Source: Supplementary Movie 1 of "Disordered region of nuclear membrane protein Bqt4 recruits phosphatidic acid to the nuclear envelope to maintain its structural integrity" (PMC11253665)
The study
The authors ask what Bqt4 does at the nuclear envelope of Schizosaccharomyces pombe. They make cells express pieces of the protein, at normal or raised levels, and examine growth, the nuclear envelope, chromosomes and lipids.

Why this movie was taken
It follows living cells over time as they express one piece, IDR-TM (residues 364-432: a disordered region plus the transmembrane domain), from the nmt1 promoter. Left panel: GFP-IDR-TM (green) and Cnp1-mCherry (magenta), the CENP-A homolog, which marks centromeres. Right panel: bright field of the same cells. In normal S. pombe cells the centromeres form a cluster on the nuclear envelope. Cells were pre-cultured overnight with 1 µM YAM2, which was washed out before filming on a fluorescence microscope. One image every 5 min; the printed clock (h:min:s) runs from 00:00:00 to 11:10:00. Scale bar 10 µm.

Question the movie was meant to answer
As cells express this fragment and go through their division cycles, do the green-labelled structures and the number and position of the centromere spots change or stay the same, and if they change, when?

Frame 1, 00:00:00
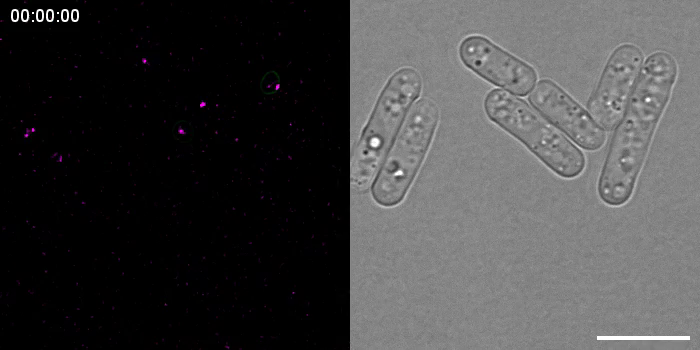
Each fission yeast cell is a rod that grows at its tips and splits in the middle, and its nuclear envelope persists through mitosis, opening only locally at the spindle pole bodies and late in the anaphase bridge (PMC11148042). Its three chromosomes' centromeres, marked by the CENP-A homolog Cnp1-mCherry, normally gather in interphase on the envelope beneath the spindle pole body, so one compact spot is expected per nucleus (PMC10730020). That cluster separates briefly in mitosis before each daughter set regroups. Bqt4 is an inner nuclear membrane protein. Here the nmt1 promoter drives only its disordered region plus membrane anchor, testing whether this piece alone, as it accumulates, disturbs the envelope or the centromeres' attachment to it.

At the start the fragment is scarce: GFP-IDR-TM forms a faint, smooth ring about 2 µm across in one cell, a barely visible one in another, and little elsewhere. That size and shape fit a membrane protein spread around a normal nucleus, and the low level suggests that strong expression has yet to begin. Most cells with a clear Cnp1 signal carry one main spot, at the rim of the brighter ring but overlying the fainter nucleus, where depth is ambiguous. One cell has two or three close spots, possibly mitotic or loosely clustered. The rods look intact; one is long, perhaps nearing division.

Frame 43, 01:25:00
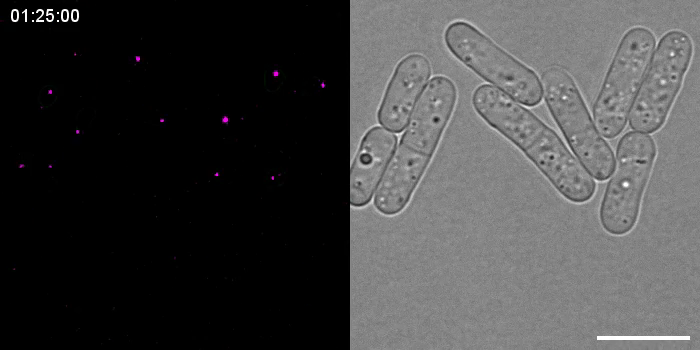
The cells are passing through mitosis and dividing normally while the fragment is still scarce. The close spots seen at the start in one cell now look mitotic: they had moved apart by 00:30, and that cell split by 00:55. The long cell formed a septum by 00:30 and separated by 00:40. Two more cells each went from one main Cnp1 spot to two well-separated spots between 00:55 and 01:10, and now have septa between them. This suggests that kinetochores are attaching to the spindle and sister centromeres are parting on time.

Each daughter or septated compartment now shows one main Cnp1 spot, as expected when centromeres regroup beneath the spindle pole body. In the cell with the clearest GFP-IDR-TM ring, the cluster stays at or near the nuclear rim as it shifts around it. The ring remains thin, smooth and no brighter, so the fragment probably has not yet built up. This interval is effectively the low-expression baseline.

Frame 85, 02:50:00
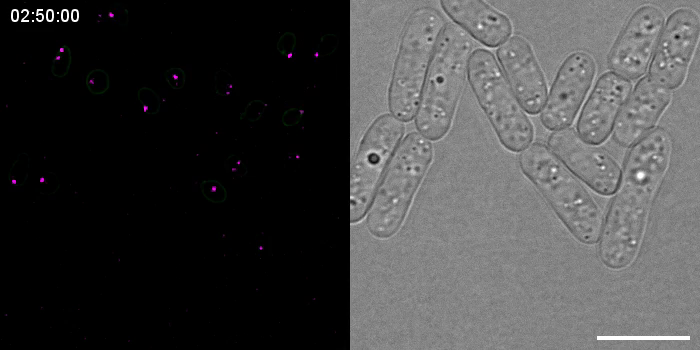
The fragment is now building up in nearly every nucleus, while the division cycle continues. GFP-IDR-TM outlined only a few nuclei before 01:25. Very faint rings can be traced in about seven by 01:40, and they strengthen between 02:30 and 02:50, when most nuclei are clearly outlined, consistent with rising nmt1-driven synthesis and delivery to the nuclear envelope. The rings are still dim, thin and smooth, with no obvious buds or aggregates, so this dose probably fits within the existing membrane.

The two septated cells separated by 01:50, and four others segregated their Cnp1 spots and divided by 02:50. One long cell at the colony's edge now has single spots about 10 µm apart at opposite ends, as expected in late anaphase.

Most interphase nuclei keep one main cluster at or near the rim. Both daughters of one recent division show two small spots each, perhaps incomplete regrouping or loosened clustering. Another long cell's paired spots could be early mitosis. These are too few to call a defect.

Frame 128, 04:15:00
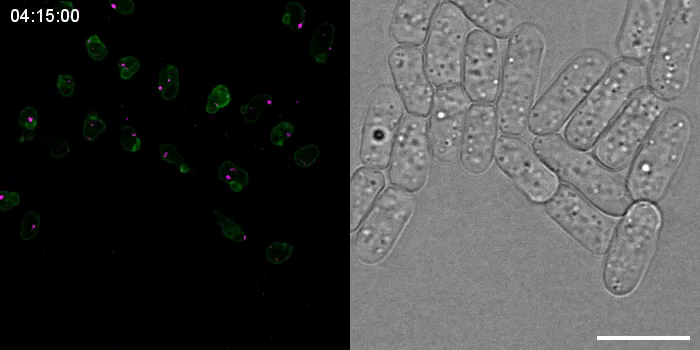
The accumulating fragment is now deforming the nuclear envelope, although the cells keep dividing. Between 02:50 and 03:15 GFP-IDR-TM still drew mostly thin rings. Local patches appeared by 03:30 to 03:45, and between 04:00 and 04:15 many rings brightened, became lobed, or gained caps and small rounded buds. This probably means that membrane is expanding or folding as the anchored fragment builds up; fluorescence alone cannot tell extra membrane from clustered protein. In some newly divided nuclei the early tails and patches lay opposite the Cnp1 spot, toward the division site, so envelope left over from anaphase may gather there first.

The presumed anaphase cell had a septum by 03:15 and two daughters by 03:30, supporting that reading. Several others divided by 04:15.

Centromeres change less clearly. Many nuclei keep one main Cnp1 spot, but several now show two or more, some dimmer or apparently inside the ring. Early mitosis or focal depth could explain some, so declustering is possible but unproven.

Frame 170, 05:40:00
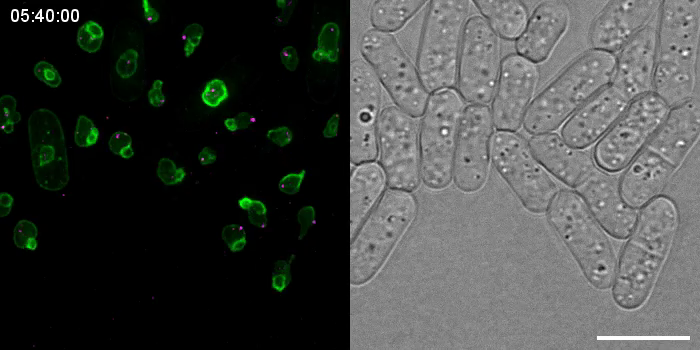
The fragment-rich membrane is now a persistent part of most nuclei, and mitosis shares it out unevenly. GFP-IDR-TM brightens, and the caps and buds become rounded secondary rings against the main nuclear ring. Several last through successive images, so they are probably membrane outgrowths or folds.

Between about 05:00 and 05:25 several nuclei stretch into two bodies joined by a thin envelope bridge. That is normal in late anaphase, but here one daughter often keeps the brightest buds while its sister is dimmer, in one pair also clearly smaller. The lobes perhaps stay with one pole. The bridges are gone by 05:40, some leaving tails, and septa or separated daughters follow, so division still completes.

One cell abruptly shows the fragment at its periphery from about 05:00, and it persists; fainter outlines appear in others by 05:40. The fragment may be spilling into peripheral ER or plasma membrane.

Centromere clustering is now measurably looser. Among rounded nuclei with bright Cnp1, roughly a third carry two or more spots, against about one in twenty before 04:10, and stray background specks are too sparse to explain that. Cnp1 also dims, and some of these nuclei may be mitotic. The brightest spot does not sit measurably deeper from the rim than before, so declustering is better supported than detachment.

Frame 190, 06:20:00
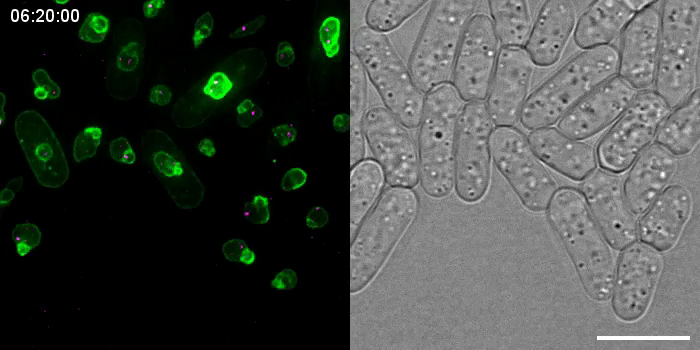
Most cells appear to be in interphase, and the fragment keeps building up rather than being cleared. The two cells septated at 05:40 separated by 05:50, with no clear new anaphase pair or septum since, as expected after the recent wave of divisions. Some postmitotic tails shortened into rounded caps, suggesting that leftover bridge membrane was drawn back. The buds and secondary rings mostly persist, and Cnp1 spots usually lie in the dimmer main body, so these lobes are probably membrane outgrowths largely without centromeres.

GFP-IDR-TM now outlines at least four cells, including long, undivided ones with bright nuclei. Two outlines emerged between 05:50 and 06:05 and grew clearer, supporting spillover into cortical ER or plasma membrane as envelope capacity is exceeded.

The brightest nucleus repeatedly shows a second Cnp1 spot across 40 minutes without anaphase. That is longer than normal early mitosis, favouring declustering there, though a mitotic delay remains possible. Elsewhere, fluctuating spots could reflect focus.

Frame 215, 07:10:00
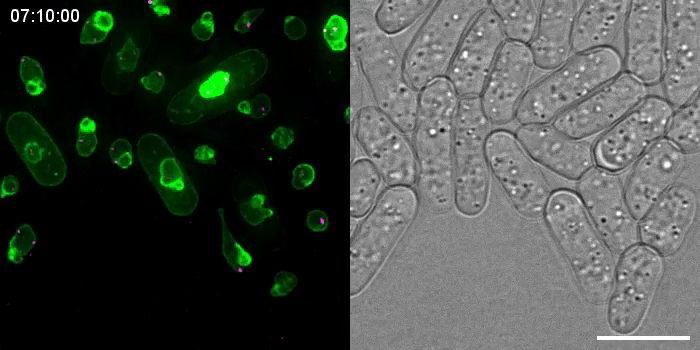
The fragment-rich membrane is still building up, and one nucleus is now being pulled or pushed out of shape. In the long cell at the colony's edge, the nuclear envelope turned angular by 06:45, then sent out a tapered extension by 07:00 that reaches about 5 µm by 07:10. Two close Cnp1 spots at 07:00 give way to one at the opposite end, with none visible in the extension. Growth this fast and along the cell axis suggests microtubule force: perhaps a spindle elongating with unequally segregated centromeres, or an interphase microtubule drawing out a membrane tether. No septum tells them apart yet.

Elsewhere, many buds have rounded into secondary rings while Cnp1 stays in the dimmer main body. The brightest nucleus has gone from a rim to nearly filled, perhaps by stacked membrane, though saturation hides detail. It still holds separate Cnp1 spots without anaphase, strengthening declustering or mitotic arrest. In one long cell, GFP-IDR-TM brightened clearly at the periphery, supporting continued spillover. I see no completed division.

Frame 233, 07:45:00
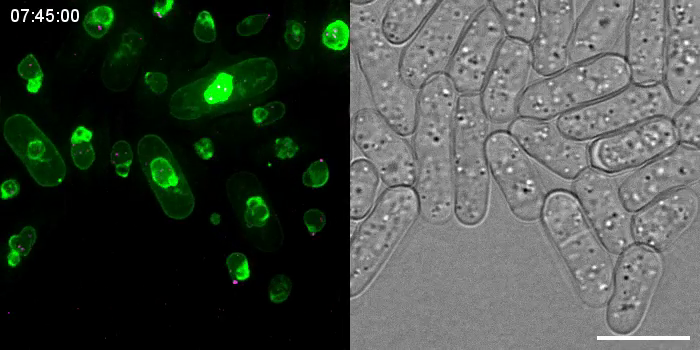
The shape change in the colony-edge cell now looks like a failed nuclear division, in which the cell divides but the chromosomes probably do not. Its nuclear envelope extension narrowed to a thread, then broke between 07:20 and 07:30, leaving a GFP-lined remnant about 1 µm across. A septum formed from about 07:20 and is clear by 07:45, separating this remnant from the main nucleus, which keeps the bright fragment-rich cap and the visible Cnp1. The septum favours a mitotic spindle over an interphase tether. The remnant's compartment probably inherited few or no chromosomes, although dim or unfocused centromeres could be missed. Syntelic attachment or loss of spindle-pole anchorage could cause this.

Declustering is better supported elsewhere: one budded nucleus repeatedly shows two or more separated Cnp1 spots in its main body without anaphase, and the brightest nucleus still does too. Most buds persist, and another long cell gains a faint GFP-IDR-TM outline, extending the spillover.

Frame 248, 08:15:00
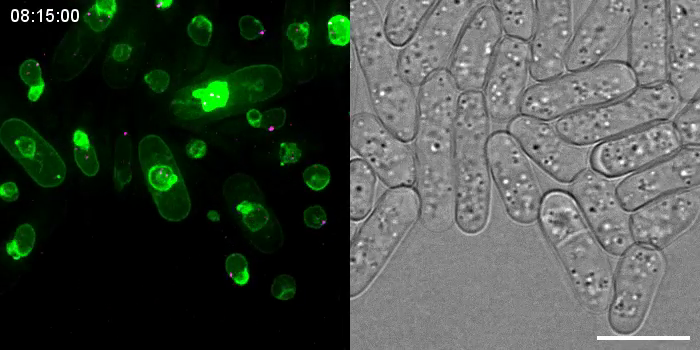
One more nucleus is entering division, while elsewhere the fragment-rich envelope keeps remodelling. In a long central cell, the nucleus carried a dim main body and one bright secondary ring about 1.5 µm across at its lower end. Cnp1 had separated into two spots by 08:00 to 08:05, one at the far side of the main body and one near the ring; by 08:15 the nucleus had stretched to about 6 µm along the cell axis, with a bright Cnp1 spot at the end opposite the ring and none clear at the other. This is probably anaphase spindle elongation. It resembles the earlier failed division, but a second centromere set could be out of focus, so missegregation is not yet shown.

The brightest nucleus grew blunt lobes from about 08:00, yet still holds separate Cnp1 spots without dividing. Lobing without anaphase suggests excess membrane is buckling outward, and the persistent spots favour declustering or arrest.

In the septated colony-edge cell, the remnant's compartment developed a large rounded body by 08:05 and altered contrast by 08:15, perhaps vacuole swelling in failing cytoplasm. It has not separated. Most buds and peripheral GFP-IDR-TM outlines persist.

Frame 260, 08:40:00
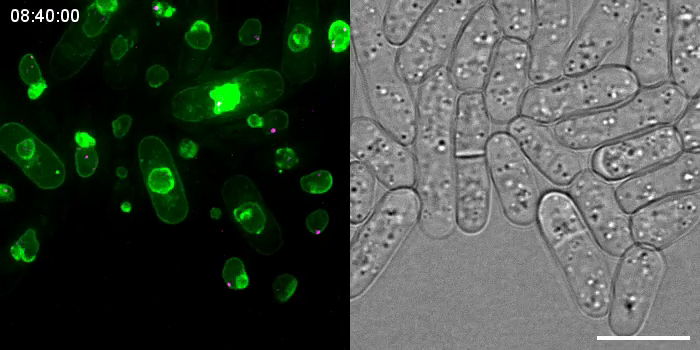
A second cell has probably divided without sharing out its chromosomes equally. The long central cell's stretched nucleus reached about 10 µm by 08:20, a pace that fits anaphase spindle elongation. Its thin envelope bridge then faded, and by 08:25 the nuclear body that held Cnp1 was drawing back with its tail, the spot moving inward from its tip. A septum appeared by 08:30 and was strong by 08:35. By 08:40, one compartment holds the larger nucleus, and the other only two GFP-lined bodies about 1 µm across, without clear Cnp1. The brighter one reached the cell tip by 08:25 to 08:30 and is about the size of the secondary ring this nucleus carried before, so it may be that ring, drawn along with the pole; the fainter one could be an envelope remnant or a piece of broken bridge. Dim or unfocused centromeres could be missed.

Spindle elongation and septation therefore still seem to run when segregation appears to fail, suggesting faulty kinetochore attachment or pole anchorage rather than cell-cycle arrest. The main envelope here was dim apart from its ring, while the brightest nucleus keeps its spots and does not divide, so total fragment signal alone does not say which nuclei missegregate.

Most buds persist, and the earlier septated cell remains joined.

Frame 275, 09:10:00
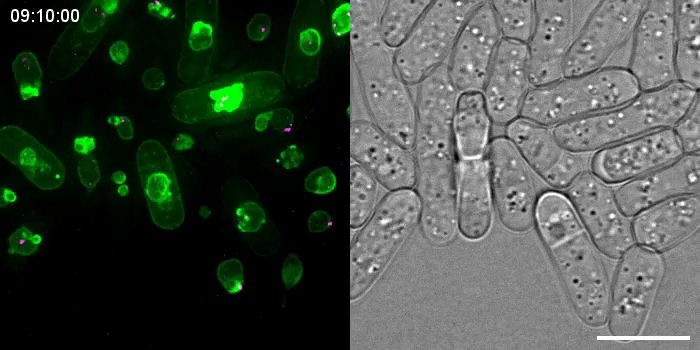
The failed-division cell has now probably come apart into two very unequal daughters. Its septum stayed intact until 09:05, then both halves abruptly changed outline by 09:10, which fits sudden septum cleavage with the freed ends tilting out of focus; the GFP-lined bodies inside remain sharp, arguing against lysis, though wall damage is possible. Its larger nucleus drew its tail into a small bud beside the main body, supporting the idea that leftover bridge membrane becomes an outgrowth. The two remnants in the other daughter moved closer but still lack clear Cnp1.

A third cell is being partitioned without visible nuclear division. In the central cell that inherited the smaller nucleus in the 05:25 anaphase, a faint septum curved across by about 08:50 and is straight and clear by 09:10. Its compact nucleus never stretched, and no GFP-lined body shows beyond the septum, so one compartment is probably anucleate, unless a sister nucleus lies out of focus. The colony-edge cell remains septated.

Its small neighbour's nucleus sent a thin tail toward one cell end by 09:05 to 09:10. This could be a microtubule pushing on the envelope or another division starting; Cnp1 is too faint to tell.

Elsewhere, buds and peripheral GFP-IDR-TM outlines persist. Several undivided nuclei still show multiple Cnp1 spots, consistent with declustering.

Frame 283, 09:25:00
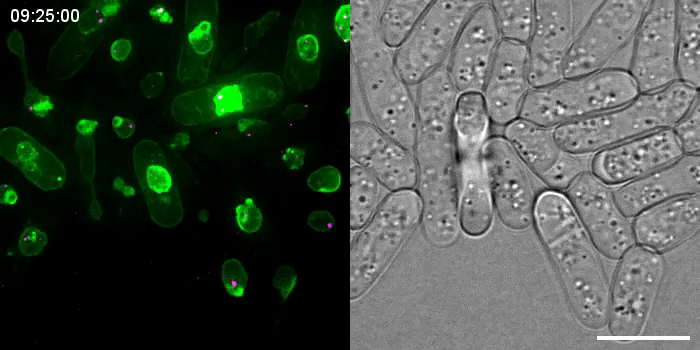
A new wave of nuclear division has begun, and in at least one nucleus centromeres lag during anaphase. In two cells with bright GFP-IDR-TM caps, the dim main body extended away from the cap: each was reaching outward by 09:20 and by 09:25 spanned about 8 to 10 µm, ending in a small bulb on a thin neck. That pace fits spindle elongation. The caps have not stretched with the dim envelope, which would bias fragment-rich membrane toward one future daughter. Visible Cnp1 in one pair lies near the cap, with none clear in the bulb; in the other it is too faint to judge, so how their centromeres are sorting is open.

Beside the brightest nucleus, another cell's Cnp1 cluster broke up from 09:15 as its nucleus stretched, and by 09:25 four spots are strung along roughly 10 µm: one leads the far bulb, one trails behind it, and two lie toward the opposite end. This suggests lagging centromeres, perhaps from delayed or faulty kinetochore attachment. A fourth nucleus, dim and budless, is also elongating.

The small colony-edge neighbour's tail has mostly withdrawn into a tapered end, favouring a transient push over division, though not excluding it. One budded cell's faint outline vanished by 09:15, so spillover there is uncertain.

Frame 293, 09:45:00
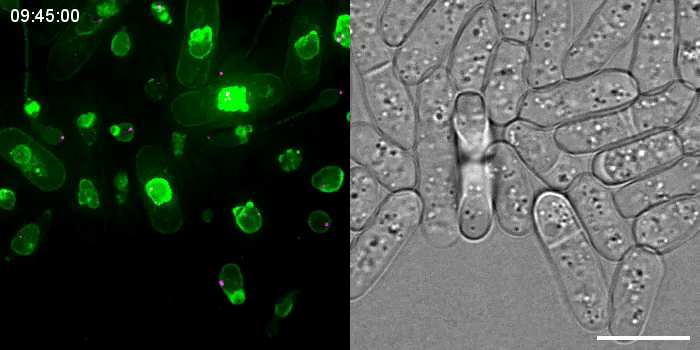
The anaphase wave is finishing, and where centromeres can be followed they reach both ends of the cell. In the cell beside the brightest nucleus, the strung-out Cnp1 spots resolved by 09:35 into one at each end and lay about 15 µm apart at 09:45, with a faint septum between them, so the earlier spread was at least partly lag that recovered within about 10 minutes. Equal chromosome shares remain unproven.

In one capped cell, at the colony's left edge, the cap does not mark a spindle pole. The dim nuclear body emerged beyond it from 09:30 with Cnp1 leading, leaving the cap at the bridge base, on one side of a new septum. Fragment-rich membrane probably lags behind pole-led chromatin. The other end has left view.

In the second capped cell, the bridge thinned and broke by 09:45, and the far part recoiled into a lobed body; Cnp1 is too faint to judge. The fourth nucleus now draws a long bridge with Cnp1 at its lower end.

The small colony-edge neighbour's nucleus put out thin tails from both ends by 09:35 to 09:40, and by 09:45 a small GFP-lined lobe hangs from one of them. That reopens division as an explanation, though pushing by microtubules from both sides would look similar.

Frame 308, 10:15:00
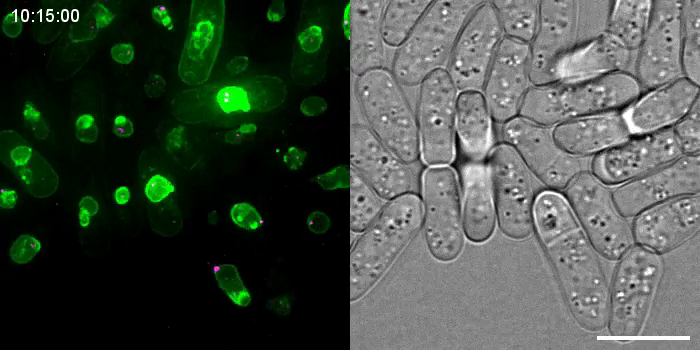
The anaphase wave is ending in cytokinesis, and a visible daughter nucleus lies on each side in at least two cells, so fragment load does not always block nuclear division. The capped cell at the colony's left edge separated by 10:00, the dim fourth cell by 10:05, the second capped cell by 10:10, and the cell with the strung-out centromeres by 10:15. Some halves tilt abruptly, favouring the same septum-release reading for the earlier failed-division cell, whose two remnants now look like one round body, fused or overlapping.

Daughter nuclei round up as tails withdraw. In the strung-out cell the bright cap stays with one daughter, so fragment-rich membrane is again shared unequally.

The central cell that septated without visible nuclear division has not separated. Its one nucleus has lost its round shape, and from about 10:05 GFP-IDR-TM lines the septum, so the fragment is reaching membrane at the division plane.

In the septated colony-edge cell, Cnp1 jumped to the tip opposite the cap between 10:05 and 10:10, as the nucleus lengthened toward it. Microtubules are probably pulling on the spindle pole; a new mitosis is possible.

One bright two-lobed nucleus crumpled by 10:15 as its peripheral GFP-IDR-TM strengthened. The brightest nucleus still does not divide. The small colony-edge neighbour's tails are lost without a septum, disfavouring division.

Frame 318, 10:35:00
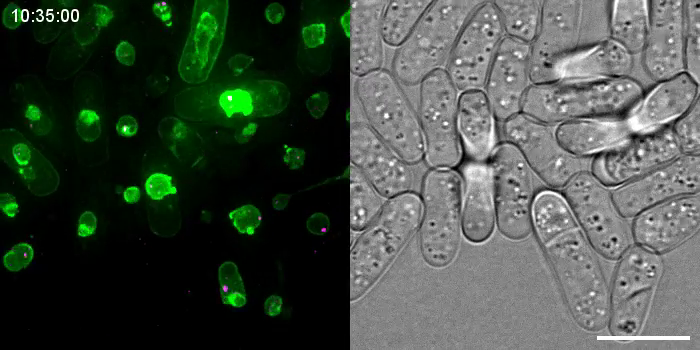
The central wave of division has finished, another nucleus is probably in anaphase, and the heavily loaded envelopes keep remodelling. At the colony's right edge, a pointed nucleus has become a small body joined to a thin GFP-IDR-TM thread at least 8 µm long, fitting a spindle-stretched bridge; its other end is out of view. In the second capped cell, the lower daughter's tail has drawn back into a compact cap.

The septated colony-edge cell's Cnp1 spot moved back beside the cap by 10:25 and stayed there, unsplit. This favours transient microtubule pulling over my suggested new mitosis.

An oblique septum-like line appeared by 10:25 in its small neighbour, beside a compact nucleus, reopening abnormal division; cytoplasmic collapse is also possible.

The two-lobed nucleus narrowed and crumpled further, one budded nucleus gained several rim protrusions, and the brightest grew blunt lobes without dividing, supporting continued membrane buckling. Its Cnp1 varies between one and two spots, so focus still limits the declustering claim.

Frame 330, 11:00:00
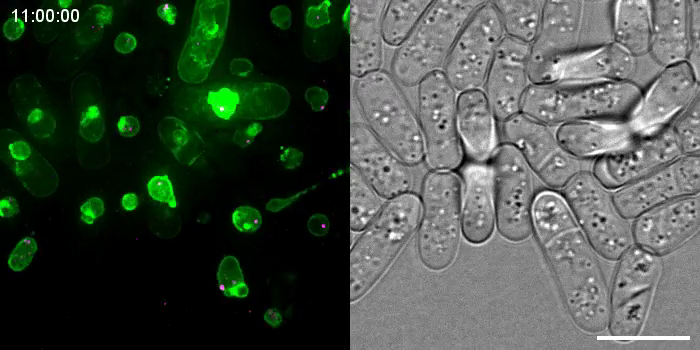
The late anaphase bridge at the colony's right edge is breaking down, while the most loaded nuclei keep losing their shape. The GFP-IDR-TM thread became beaded and then gapped by 10:55 to 11:00, its near body drawn into a teardrop, which fits bridge scission with membrane about to retract.

The bright, crumpled nucleus has lost its continuous outline and is now a small mass with scattered patches inside a strongly outlined cell, probably envelope collapse. In the central cell that septated without visible nuclear division, GFP-IDR-TM still lines the straight septum and the surrounding cell edge, favouring plasma membrane as one site of spillover, and its only nuclear body stays on one side.

One bright budded nucleus became pointed by 10:55, with a second Cnp1 spot near the tip, then blunted again, suggesting transient microtubule force. A smaller nucleus's compact Cnp1 cluster loosened into several spots by 10:55 to 11:00; declustering or early mitosis could explain this. In the septated colony-edge cell, the Cnp1 spot drifted about midway along the nucleus by 10:45 and came back to the cap by 10:50, a smaller excursion than the one at 10:10.

The small colony-edge neighbour's cytoplasm darkened and clumped beside its persistent oblique line, suggesting the cell is dying. The brightest nucleus still does not divide.

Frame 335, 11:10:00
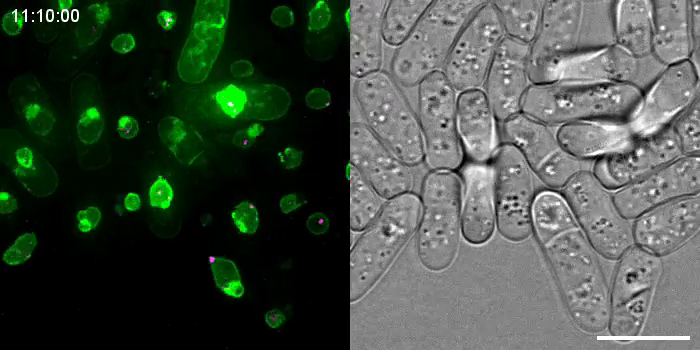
The broken anaphase bridge at the colony's right edge has been drawn back into its nucleus: the beaded GFP-IDR-TM thread shortened to a stub by 11:05 and was gone by 11:10, leaving a compact body with a bright patch. This supports leftover bridge membrane as one source of caps.

In the septated colony-edge cell, two Cnp1 spots of unequal brightness lay at or beside the cap at 11:00 and 11:05; by 11:10 the bright one was about 3 µm away at the opposite, newly pointed tip. This resembles the 10:10 excursion, favouring recurrent microtubule pulling on attached centromeres, but the second spot means declustering or a new mitosis could be involved. The bright budded nucleus withdrew its point, while the nucleus in the cell with the lined septum lost its clear ring, through collapse or defocus.

Over the movie, clear rings spread by 02:50, and envelope deformation followed from about 03:30. Among rounded nuclei with bright Cnp1, those with two or more spots rose from about one in twenty to roughly a third from about 04:15 to 04:30. Suspected unequal divisions appeared after 07:00, and one central cell septated without visible nuclear division from about 08:50. Many cells still divided. Declustering is therefore well supported, while release from the envelope is not resolved here.

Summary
Fission yeast divide with a largely closed nuclear envelope, and the Cnp1-marked centromeres normally cluster on it in interphase. In this movie the nmt1 promoter gradually loads that envelope with GFP-IDR-TM. At 00:00 the fragment was barely detectable, and early divisions separated Cnp1 normally. Very faint rings spread from about 01:40 and were clear in most nuclei by 02:50. From about 03:30 the envelopes gained patches, then lobes and buds, many of which persisted as secondary rings by 05:40. Leftover anaphase bridge membrane was drawn back into some nuclei, where it probably contributed to caps. From about 05:00 the fragment also outlined some cells, suggesting spillover to cortical ER or plasma membrane. Nuclei with several Cnp1 spots became common from about 04:15 to 04:30. Two cells, at about 07:10–07:45 and 08:15–08:40, formed septa between very unequal nuclear bodies, and a third, from about 08:50, septated although its single nucleus was not seen to stretch. Yet several divisions near 09:25–10:15 left a nucleus on each side. By 11:10 the most heavily loaded nuclei were severely misshapen, and one bright nucleus had not divided for hours.

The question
The movie largely answers it. The green structures clearly change: faint rings (00:00 to about 03:15) become budded, lobed envelopes (from 03:30–04:15; plain at 05:40), then grossly deformed masses in some cells (08:15, 11:10). Centromere number changes too. Among rounded nuclei with bright Cnp1, about one in twenty had two or more spots before 04:10, and roughly a third from 04:15 to the end; a stricter count still gives about a fifth to a third. Background specks are too sparse to explain this, and the brightest nucleus holds separate spots without anaphase in most images from about 05:30 to 09:50. Other work finds a single focus in wild-type cells (PMC10730020). Declustering is therefore well supported, beginning about 45 minutes to an hour after the first envelope patches. Position is less certain: through most of the movie the brightest spot lies no deeper from the rim than before, so this view does not show release from the envelope. Dimming Cnp1, focus, some mitotic nuclei and the lack of an uninduced control limit exact counts.

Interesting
First, cells septated although one compartment received only small GFP-lined remnants, or no visible nucleus (07:45, 08:40, 09:10). Chromosomes may have missegregated through faulty kinetochore attachment or pole anchorage. I am fairly sure of the unequal partition, less of the cause. The paper's tubulin movie (Supplementary Movie 2) agrees: as GFP-IDR-TM brightens, a spindle elongates from a nucleus that stays at one end, and a septum then cuts off a compartment without a comparable nucleus. Loss of the clustering factor Csi1 likewise disturbs both clustering and segregation (PMC10730020). Z-stacks with labelled histone, spindle poles and kinetochores would test the cause, as would spindle-checkpoint mutants.

Second, fragment-rich membrane is shared unequally: caps often stay with one daughter or at the bridge base while the dim body extends (05:40, 09:45), and one bright remnant may be a former secondary ring (08:40). Daughters could therefore inherit different membrane loads. The asymmetry is clear, its cause and consequences are not. Lineage tracking with an independent envelope marker and electron microscopy would show whether caps are extra membrane or protein clusters.

Third, in the septated colony-edge cell, Cnp1 twice moved to a tip opposite the cap (10:10, 11:10). Microtubules may be pulling centromeres and a softened envelope. This is tentative, from one cell, and a second Cnp1 spot just before the last move leaves mitosis possible. Imaging tubulin and Sad1, then depolymerising microtubules, should show whether the excursions stop.

